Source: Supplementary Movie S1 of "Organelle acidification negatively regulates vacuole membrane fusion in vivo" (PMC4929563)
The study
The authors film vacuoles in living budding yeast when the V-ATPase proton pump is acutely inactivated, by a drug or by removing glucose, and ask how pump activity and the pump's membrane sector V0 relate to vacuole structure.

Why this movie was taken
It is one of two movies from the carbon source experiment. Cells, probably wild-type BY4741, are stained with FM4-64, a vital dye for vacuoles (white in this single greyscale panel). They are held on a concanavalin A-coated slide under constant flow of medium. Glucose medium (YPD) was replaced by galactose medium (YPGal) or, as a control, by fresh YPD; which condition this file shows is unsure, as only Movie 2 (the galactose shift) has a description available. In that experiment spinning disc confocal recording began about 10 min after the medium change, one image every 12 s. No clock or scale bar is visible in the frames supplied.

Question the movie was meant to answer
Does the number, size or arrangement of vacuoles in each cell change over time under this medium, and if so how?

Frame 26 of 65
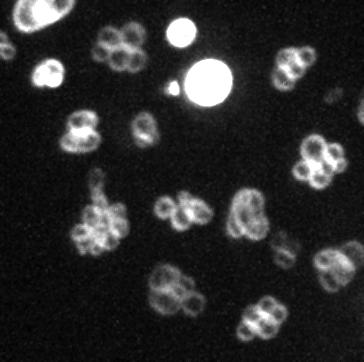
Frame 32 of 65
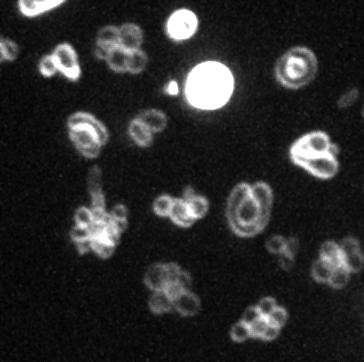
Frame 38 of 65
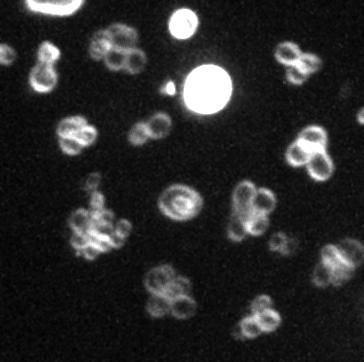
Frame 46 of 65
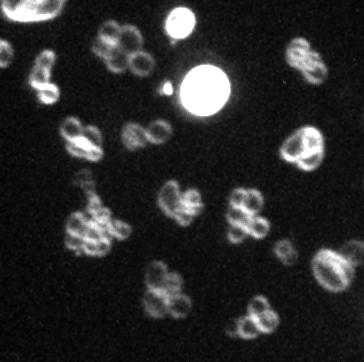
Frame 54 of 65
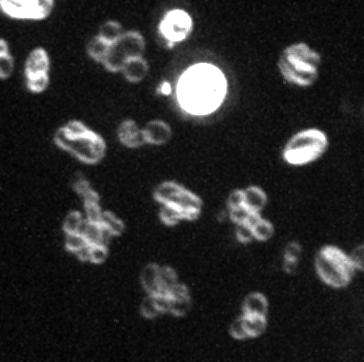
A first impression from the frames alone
One vacuole set runs a full cycle within about 3 min: bead chain, single broad profile, nested rings, then several lobes again. Seen: a chain of four or so lobes (32) becomes an elongated profile (33), a large vacuole with an open lumen (37) and a ring enclosing a ring (38-39), then reopens into a curved lobe plus several small lobes (44-48). The right-of-centre cell makes a similar reversible switch: beads at 14, elongated lobes at 15-17, nested at 32-33, small lobes again by 43-46. Inference: repeated complete fusion and fission is a demanding explanation at this speed. The lobes may be one continuous, partly deflated membrane joined by narrow necks, switching between bead-like, tubular and cup shapes as excess area or tension changes. Lobes within a cluster are often similar in size, as connected beads of one membrane could be. If so, counting rings would not count vacuoles. Overlap of separate vacuoles remains an alternative.

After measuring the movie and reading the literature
Two yeast vacuole clusters merge, nest and re-bead
In a film of glucose-fed yeast labelled "stable", 2 of 7 vacuole clusters followed frame by frame turned from beads into tubes or a large nested body and back into lobes within minutes, but the film cannot show whether the beads are separate vacuoles or parts of one.

The idea that the beads are one connected vacuole is untested: it needs marker exchange between lobes, resolved z-stacks and mutants, none available here. What can be said is about shape.

The film is the glucose control, titled "Stable vacuole structure in medium with glucose". I followed seven clusters through every frame. Two clearly cycle. In the centre cell, lobes at frame 32 give a broad open profile at 37, a ring in a ring at 38-39, a compact body to 44, then separate rings by 47-52. The profile at 37 is 24-26 px wide against 14-16 px for lobes; mean lumen count goes 2.9, 1.3, 2.3, so the return is partial. In the right cell beads become tubes, a nested ring, then beads again. Two other clusters return less clearly and three do not cycle. Repeated frames, drift and synchronous jolts are excluded.

Some measurements went against the reading. Automatic counts miss the right cell's bead-to-tube switch at frames 14-15 and show no clear recovery later. That step ranks 5th of 64 for change in the upper half of the cell but only 18th in the lower half. The galactose movie, 0 of 1, shows kidney and nested bodies but no full cycle.

For these two clusters I put joined lobes at about 40%, true fusion and fission at 35%, mainly rotation or overlap at 20%, and technical artefact at 5%. The images are maximum projections, so a nested ring may be a fold, an inclusion or a stack. The claim that fusion and fission would be too fast is weak: Fig. 8A shows a vacuole partitioned 1 min after salt.

Lumen number also falls in six of seven measured clusters, whereas Fig. 4D reports unchanged classes in glucose after 45 min. Light-induced fusion, which the authors warn of, is a possible but untested cause.

The paper says re-fission hardly occurs, about glucose withdrawal, and I found no report of these cycles in the text read or Figs 3, 4 and 8. The nearest paper I opened, PMC3562189, already gives the fusion-fission balance and the area-to-volume logic. What remains is visible reversal within 3-5 min in 2 of 7 clusters. Two likely closer papers could not be opened, so novelty is provisional.

The deciding experiment is bleaching a lumenal marker in one lobe during the beaded phase, with fast z-stacks.

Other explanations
1. True rapid fusion then fission, about 35%. For: morphology is held to be a fusion-fission equilibrium; coalescence in this system needs Vam3; Fig. 8A timing; lumen number falls in 6 of 7 measured S1 clusters (rho -0.42 to -0.72). Against: several fusions would be needed in one interval at f14-15, if the visual reading there is right.
2. Mainly rotation or overlap of separate, unchanging vacuoles, about 20%. For: maximum projection, poor z resolution, cells wobble, a tube end-on looks like a ring, and no 3D test is possible here. Against: a 24-26 px profile replaces 14-16 px lobes, and intermediates are seen.
3. Focus, drift, bleaching or splice artefact, about 5%. Against: checks.
4. Light-driven change, a possible cause alongside either reading. For: authors warn of light-induced fusion, and the +Glc classes hold over 45 min in Fig. 4D while S1 counts fall. Untested, and it does not explain re-beading.

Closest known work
Nearest opened: PMC3562189 (Michaillat and Mayer 2013, passages). Same: vacuole number as a fusion-fission equilibrium, and fragmentation as fitting membrane surface to reduced volume. Differs: steady-state morphology of mutants, rates not measured. Left as new: visible reversal within minutes in 2 of 7 clusters without deliberate stress.
PMC4929563 (source, passages): equilibrium stated, this movie called stable.
PMC9282455 (passages): equilibrium, in vitro fission assay; no such cycle in those passages.
PMC10972560 (passages): "coordinated cycles" of fission and fusion set number and size; no such time course in those passages.
PMC3431933 (Zieger and Mayer 2012) and PMC1995711 (Baars 2007): probably closer, could not be opened, so novelty is not secure.
PMC12550850 (search result only): deflated lipid vesicles, a physical analogue.

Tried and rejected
Drift, repeated frames, saturation: rejected. Synchronous flow or focus pulse: rejected. Automatic lumen counts register coalescence that can be seen (S2 cell e 2.9 to 1.6, j 1.9 to 1.0) but miss the right cell's f14-15 change, so turn counts (S1 2-6, S2 0-4 per cell) are not used as evidence. Frame similarity after in-plane rotation is lower in S1 than S2 (lag 1 0.931 v 0.972, 5 v 13 tracked cells), but S1 is noisier, more lobed and lost many tracks; it shows only that S1 is not stiller. Ring fit failed at f38-44 of the centre cell. Area/volume conservation: undecidable. Equal lobe size as proof of connection: dropped. A check gave no output and was rerun as a check.

